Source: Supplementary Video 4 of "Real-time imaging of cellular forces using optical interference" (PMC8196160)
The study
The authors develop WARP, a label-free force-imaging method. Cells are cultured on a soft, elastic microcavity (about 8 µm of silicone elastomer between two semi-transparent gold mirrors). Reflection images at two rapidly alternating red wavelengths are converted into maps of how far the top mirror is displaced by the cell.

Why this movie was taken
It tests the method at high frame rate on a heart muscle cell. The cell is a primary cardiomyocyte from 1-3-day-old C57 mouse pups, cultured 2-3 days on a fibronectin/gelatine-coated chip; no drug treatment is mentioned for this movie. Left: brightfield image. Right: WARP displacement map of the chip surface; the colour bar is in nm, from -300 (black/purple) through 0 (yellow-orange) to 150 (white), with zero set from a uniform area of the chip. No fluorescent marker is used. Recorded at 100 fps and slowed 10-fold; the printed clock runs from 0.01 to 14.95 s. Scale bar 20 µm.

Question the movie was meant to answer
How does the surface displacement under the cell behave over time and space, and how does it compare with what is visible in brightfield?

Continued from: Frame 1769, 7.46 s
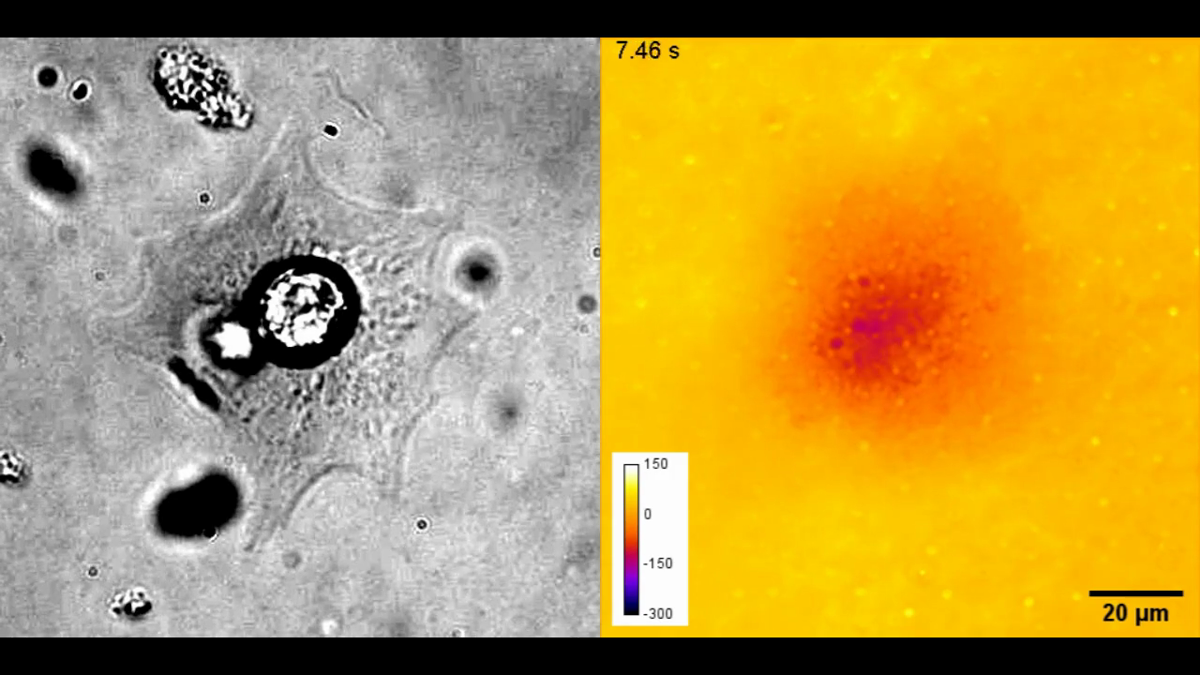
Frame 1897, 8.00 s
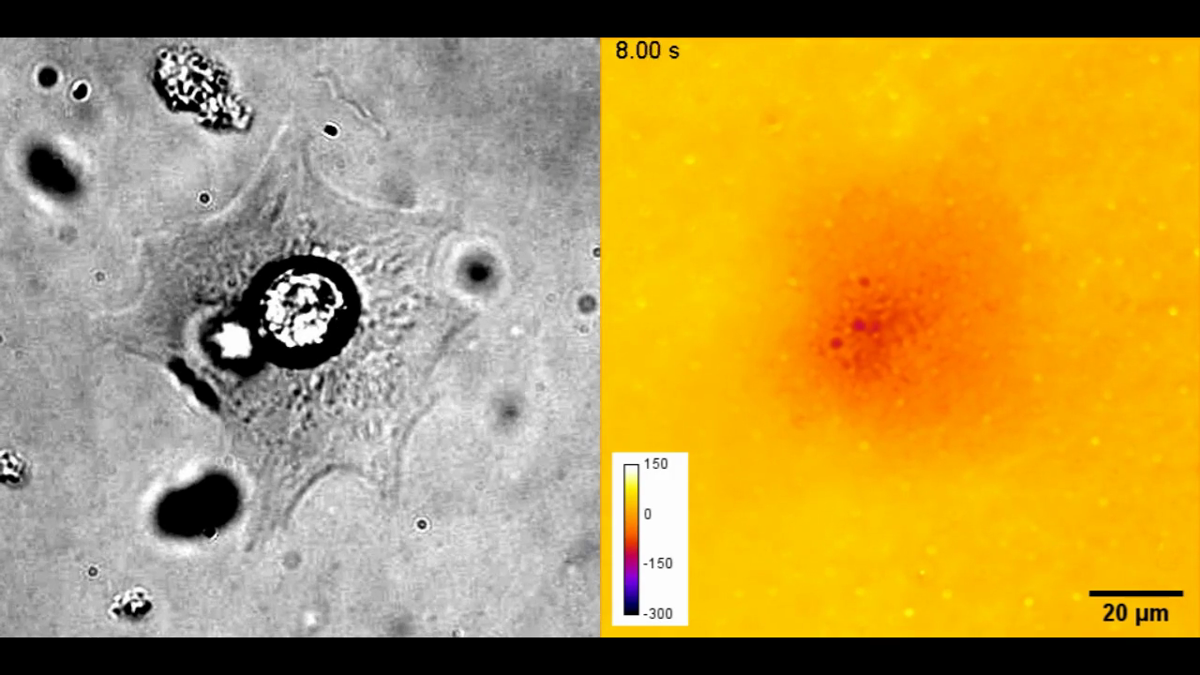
The cardiomyocyte finishes relaxing from its early sixth beat and rests. The remaining central dip shrinks most between 7.46 and 7.64 s, fades slightly more by about 7.8 s, then holds at tens of nanometres through 8.00 s. The corner lifts do not return, and brightfield shows no visible shortening.

This recovery resembles those after longer pauses, so the short preceding interval did not visibly slow release or leave extra resting tension. The cell's calcium removal, probably mainly by SERCA and the sodium-calcium exchanger, therefore seems to have reserve at this rate, though the map shows its mechanical result rather than calcium itself. A steady floor again fits sustained cytoskeletal tension.

Only about 0.7 s has passed since the cell was seen contracted at 7.28 s, less than any interval so far, so this quiet period cannot yet tell whether the next beat will follow a short or a long interval.

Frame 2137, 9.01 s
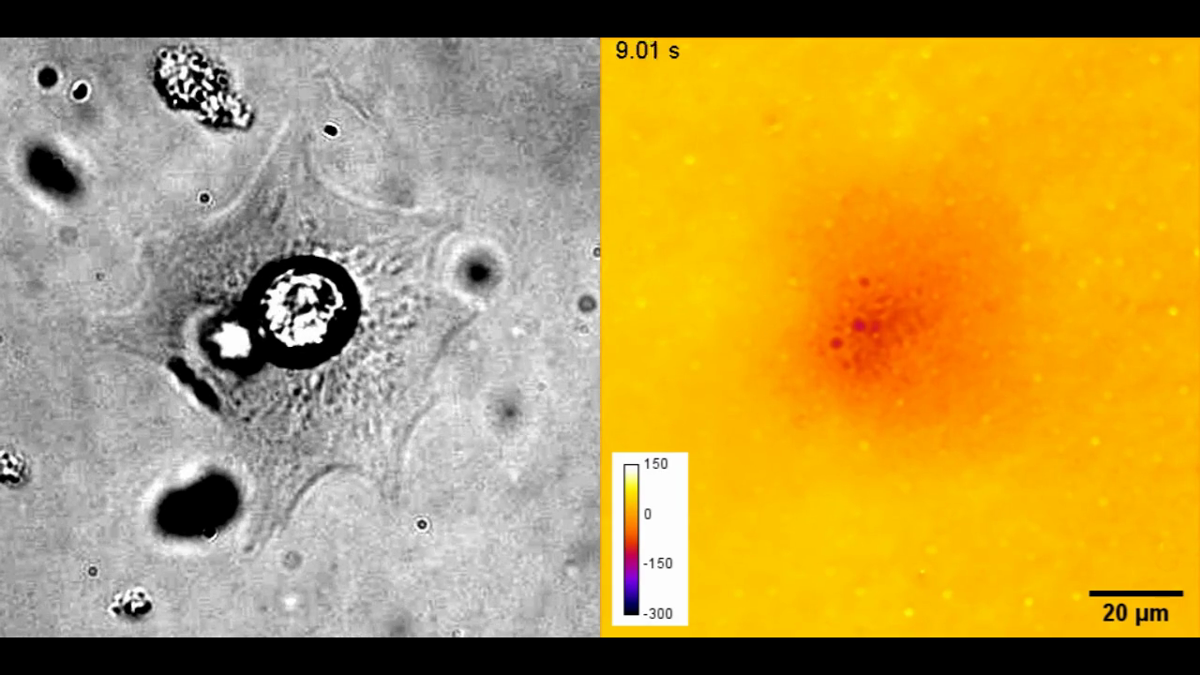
The cardiomyocyte stays in diastole until the end of this interval, so its early sixth beat is followed by a long wait. No earlier moment shows the deep dip or corner lifts, and a beat relaxing as slowly as the earlier ones could not fit unseen between them. The sixth beat began near 7.1 s, so the cell has now waited about 1.9 s, the longest interval so far.

Both short intervals have now been followed by a long one. An early beat may delay the next by resetting the pacemaker process or leaving the sarcoplasmic reticulum more time to reload before spontaneous release, but two cases and a force readout cannot establish this.

Resting tension holds its floor of tens of nanometres until 9.01 s. At that moment the centre sinks by about 5 nm while a ring around it rises by about 1 nm, the same pattern as a full beat in miniature, so this is the first trace of the seventh contraction.

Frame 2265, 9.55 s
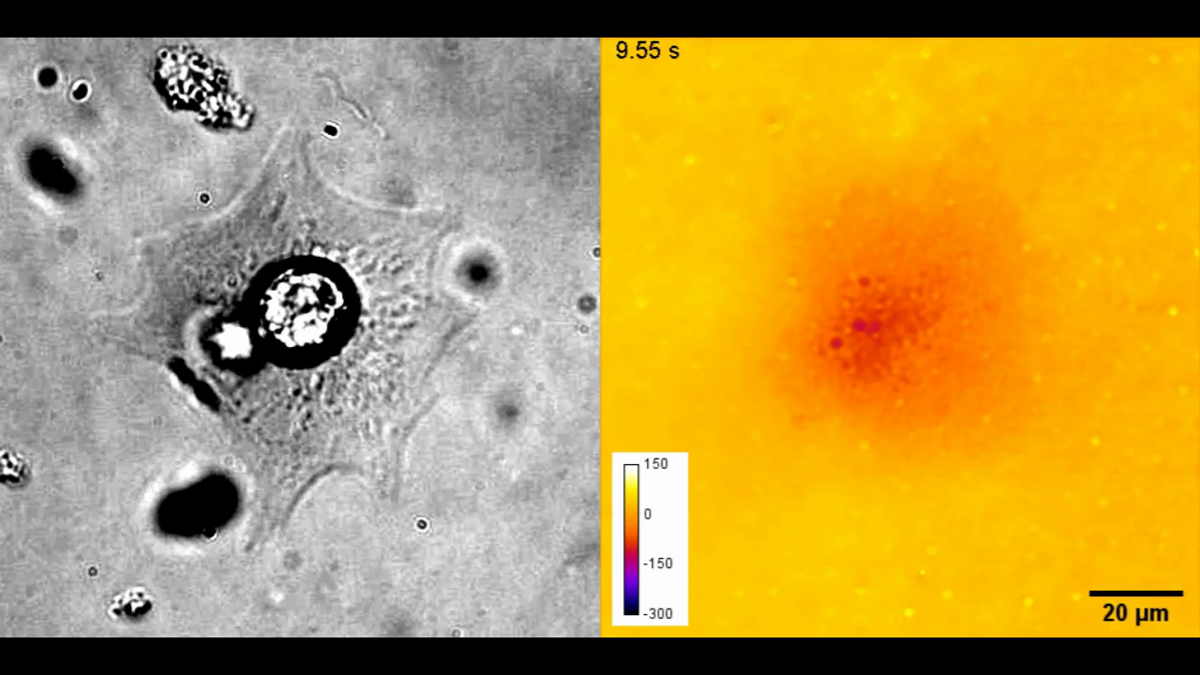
The cardiomyocyte ends its long diastole with a seventh beat. From the first few nanometres at 9.01 s, its body presses the surface to about -300 nm within roughly 0.05 s, as expected when calcium release recruits myofibrils across the cell almost together. The same corner adhesions lift.

The beat begins about 2.9 s after the fifth, short of two of the preceding long intervals. An extra beat slotted into an undisturbed pacemaker would keep the full span, so the early sixth beat probably reset the clock; uneven spontaneous firing remains possible.

Release is again fast, then slow. The centre reaches roughly -220 nm by 9.19 s, with weakened lifts, and about -130 nm by 9.29 s, when the lifts are nearly gone; the remaining dip then eases almost to its resting floor by 9.55 s. The corner lifts peaked at the same height as in the early sixth beat, so nearly doubling the rest changed neither the strength nor the release visibly.

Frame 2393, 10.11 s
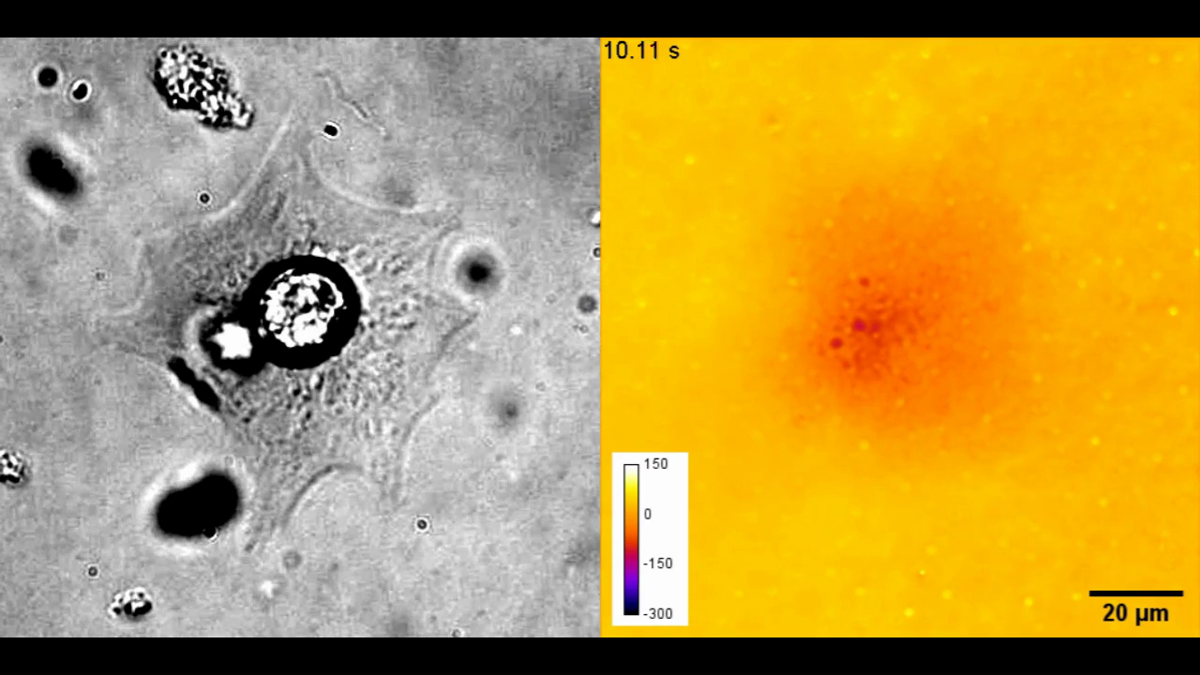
The cardiomyocyte rests in diastole throughout this interval, completing the slow tail of its seventh relaxation. The dip under its body fades slightly, mostly before about 9.8 s, then holds at tens of nanometres. The corner lifts do not return, and the cell margin shows no visible shortening in brightfield. The return to a similar floor after beats with both short and long preceding rests suggests that sustained cytoskeletal tension is largely independent of beat history. The last slow recovery could still come from residual cross-bridges or from viscoelastic relaxation of the cell or chip.

The fixed spots also become slightly shallower as the surrounding dip fades, most clearly in one of the central pair. They probably ride on the broader deformation rather than generating force of their own.

The seventh beat began about 1.0-1.1 s ago, so the cell is now near its short interval. Without a contraction yet, a long interval is becoming more likely but is not established.

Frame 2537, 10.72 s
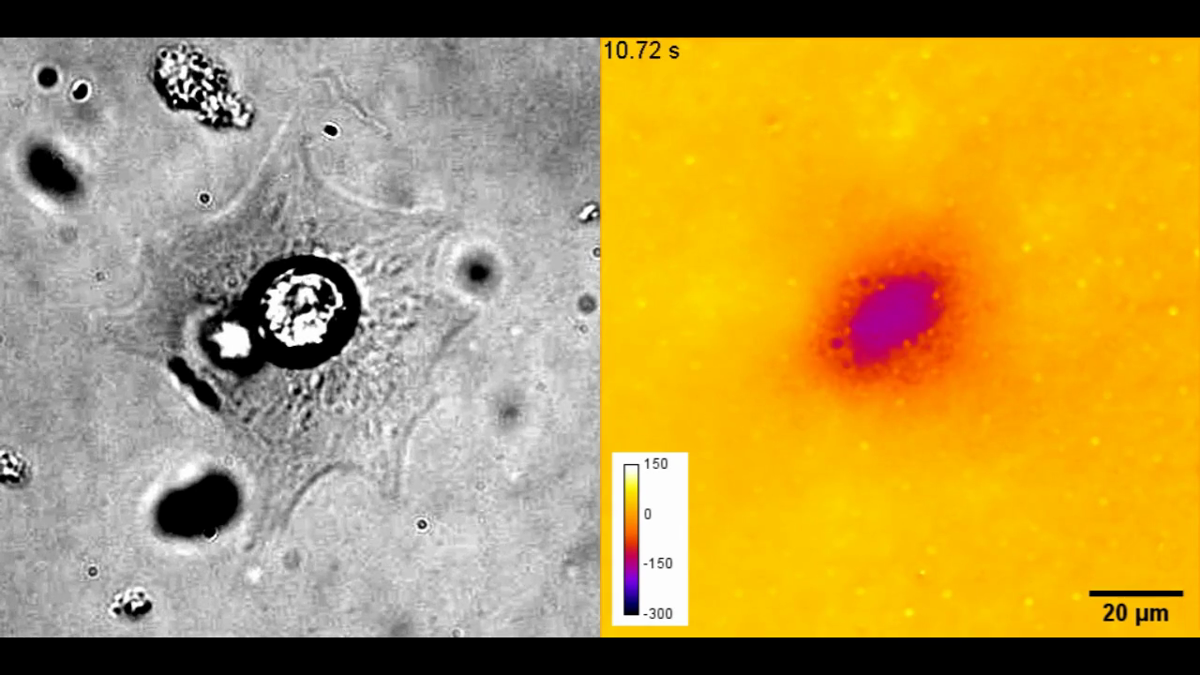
The cardiomyocyte ends another long diastole with its eighth beat, caught early in the upstroke. It holds its resting floor with no visible creep through 10.62 s. By 10.72 s the body has pressed a narrow central patch to somewhere near -170 nm, so activation is abrupt, as expected when an action potential triggers calcium release throughout the cell.

The outer parts of the broad resting dip have already risen toward baseline, and the corner sites have begun to lift by about 5-10 nm. The periphery is therefore probably being pulled up while the centre is pushed down. This argues against the late loading of corner adhesions I considered at 4.50 s, where the early pattern looked similar. The patch's flat, sharp-edged floor may still reflect motion between the two wavelength exposures, so its exact depth is unreliable.

The beat begins about 1.7 s after the seventh. The cell thus favours a cycle of about 1.6-1.7 s, interrupted by occasional early beats, with one longer wait after the last early beat, though force alone cannot identify their trigger.

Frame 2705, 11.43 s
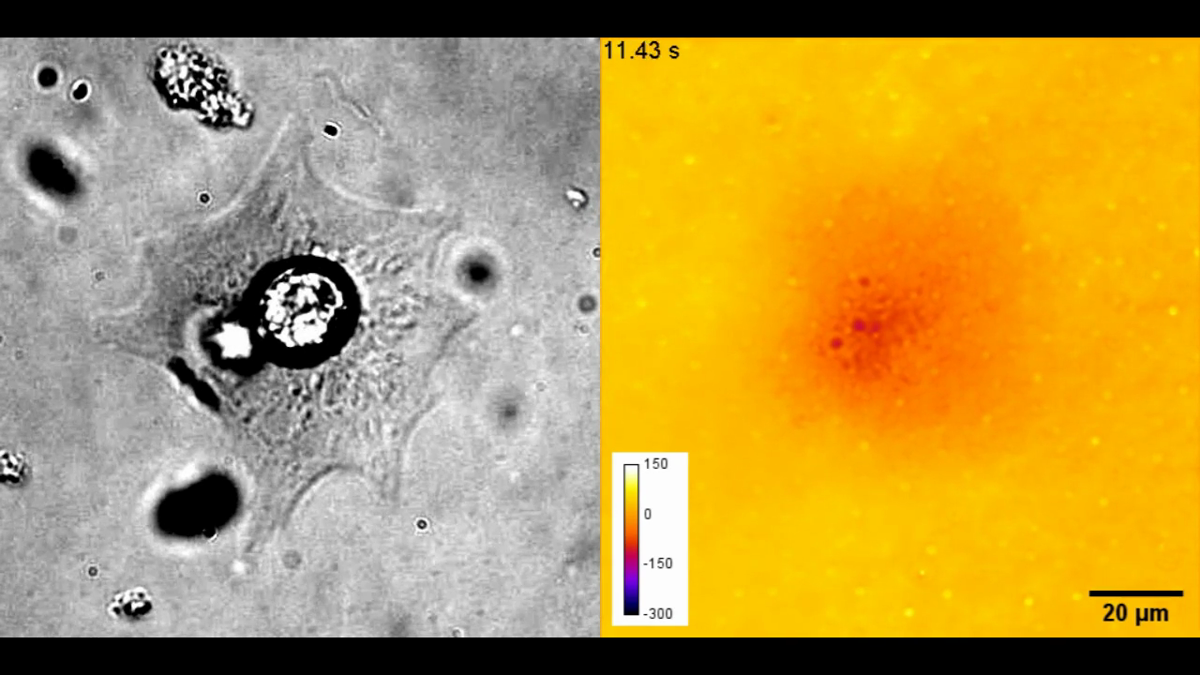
The cardiomyocyte completes its eighth beat and relaxes. From the partial contraction at 10.72 s, the body presses the surface to -300 nm or beyond by 10.82 s, while lifts return at the left, top and lower corners and as two separate patches beside the two right-hand corners. The surface between those two corners rises less, which again favours tension focused on corner adhesions over an even elastomer bulge. The lifts are nearly a tenth lower than in the seventh beat. The rest before it was of ordinary length, so strength varies for reasons other than rest alone.

Release is fast: the dip is near -170 nm with faint lifts by 10.94 s, and mostly gone by 11.08 s. The tail then eases toward the resting floor by 11.43 s, as expected when calcium clearance and cross-bridge detachment finish.

The part of the dip added by contraction stays centred in one place through the beat, about 8 µm from the off-centre low seen at rest. The lowest point drifts back to that resting low as the contraction fades. The two loads therefore overlap but are not centred together; the refractile bodies overlying the resting low could still bias the reading. About 0.7-0.8 s after onset, it is too early to judge the next interval.

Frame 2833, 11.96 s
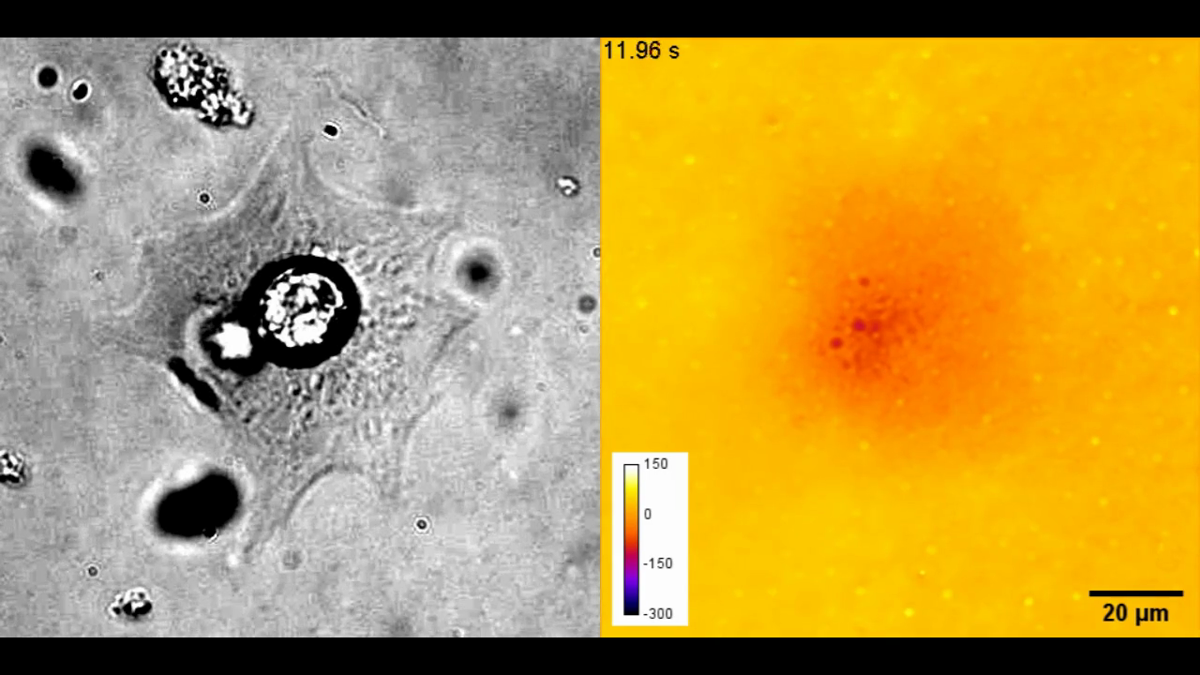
The cardiomyocyte rests in diastole throughout this interval. The last of the tail fades slightly under its body, then the surface holds its usual floor of tens of nanometres. The corner adhesions show no lift, and the cell edges and granules stay still in brightfield.

The eighth beat began between 10.62 and 10.72 s, so at least 1.24 s has now passed. That is essentially beyond the short intervals seen after the first and fifth beats, making this another long cycle. An early beat thus seems to be an occasional event in a slower rhythm. Slow pacemaker depolarisation or refilling of the sarcoplasmic reticulum probably sets the wait, but both can proceed without producing force.

The flat floor shows no gradual rise in tension before the next firing, so any such build-up is mechanically silent at this resolution. If the 1.6 s cycle holds, the ninth beat should start near 12.2-12.4 s.

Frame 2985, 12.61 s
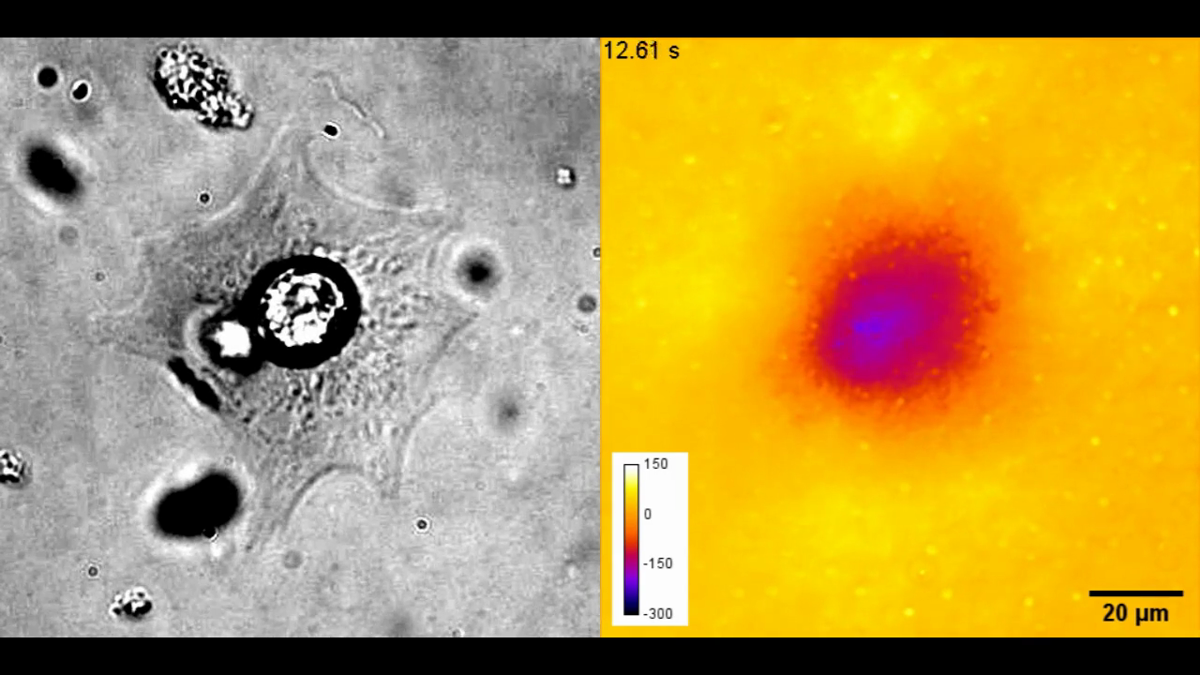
The cardiomyocyte fires its ninth beat within the predicted window. It stays at its resting floor through 12.30 s and is contracting strongly by 12.40 s, giving an interval of about 1.7 s. This third long cycle in a row strengthens the case for a slow rhythm with occasional early beats, probably spontaneous.

The upstroke shows how load builds. At 12.40 s the dip is already near -270 nm, and the corners are rising, most clearly the right-hand pair. The beat peaks near 12.45 s, with the centre beyond -300 nm and all the corner lifts at their highest. Centre and corners thus load together, as expected if myofibrils pull on the corner adhesions while the body bears the balancing push. By 12.51 s release has begun: the dip is wider but shallower at its centre, and the lifts are falling, first beside the upper right corner. The deepest point meanwhile drifts toward the off-centre resting low, as it should when a fading central contraction adds to a resting dip that lies to one side.

By 12.61 s the centre has recovered to about -170 nm and the lifts are nearly gone, again a fast release. Brightfield still shows little shortening.

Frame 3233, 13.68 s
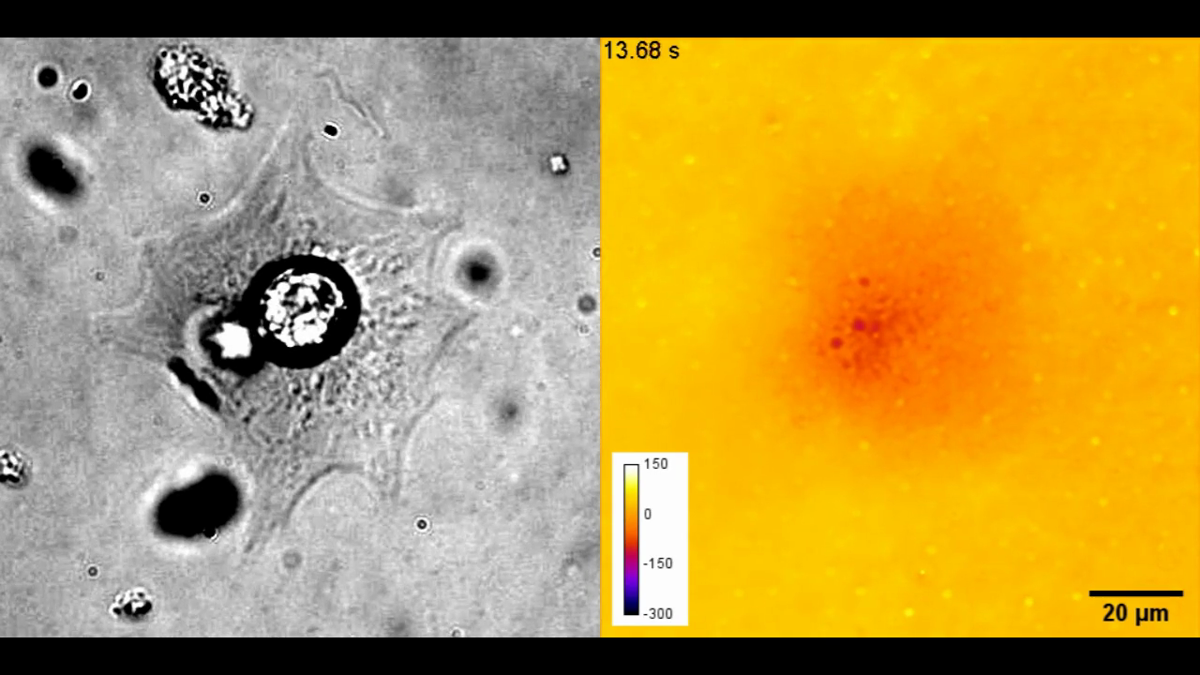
The cardiomyocyte completes its ninth relaxation and then stays in diastole. Most of the remaining dip disappears between 12.61 and 12.78 s, while the last faint lifts beyond its upper and lower margins sink back toward baseline. Centre and edge therefore unload together in opposite directions, as expected if myofibrils releasing the corner adhesions also remove the balancing push under the body. The small central residue eases until about 13.2 s, then holds at tens of nanometres, again with no visible creep.

About 1.3 s has passed since this beat began, so the short intervals of about 1.0-1.1 s are ruled out here. That matters because both early beats were separated by three long cycles, which a repeating four-beat pattern would explain. Such a pattern would have placed an early beat in this interval, so occasional irregular triggering, perhaps by spontaneous sarcoplasmic reticulum calcium release, fits better. If the cycle of about 1.7 s holds, the tenth beat should start near 14.1 s.

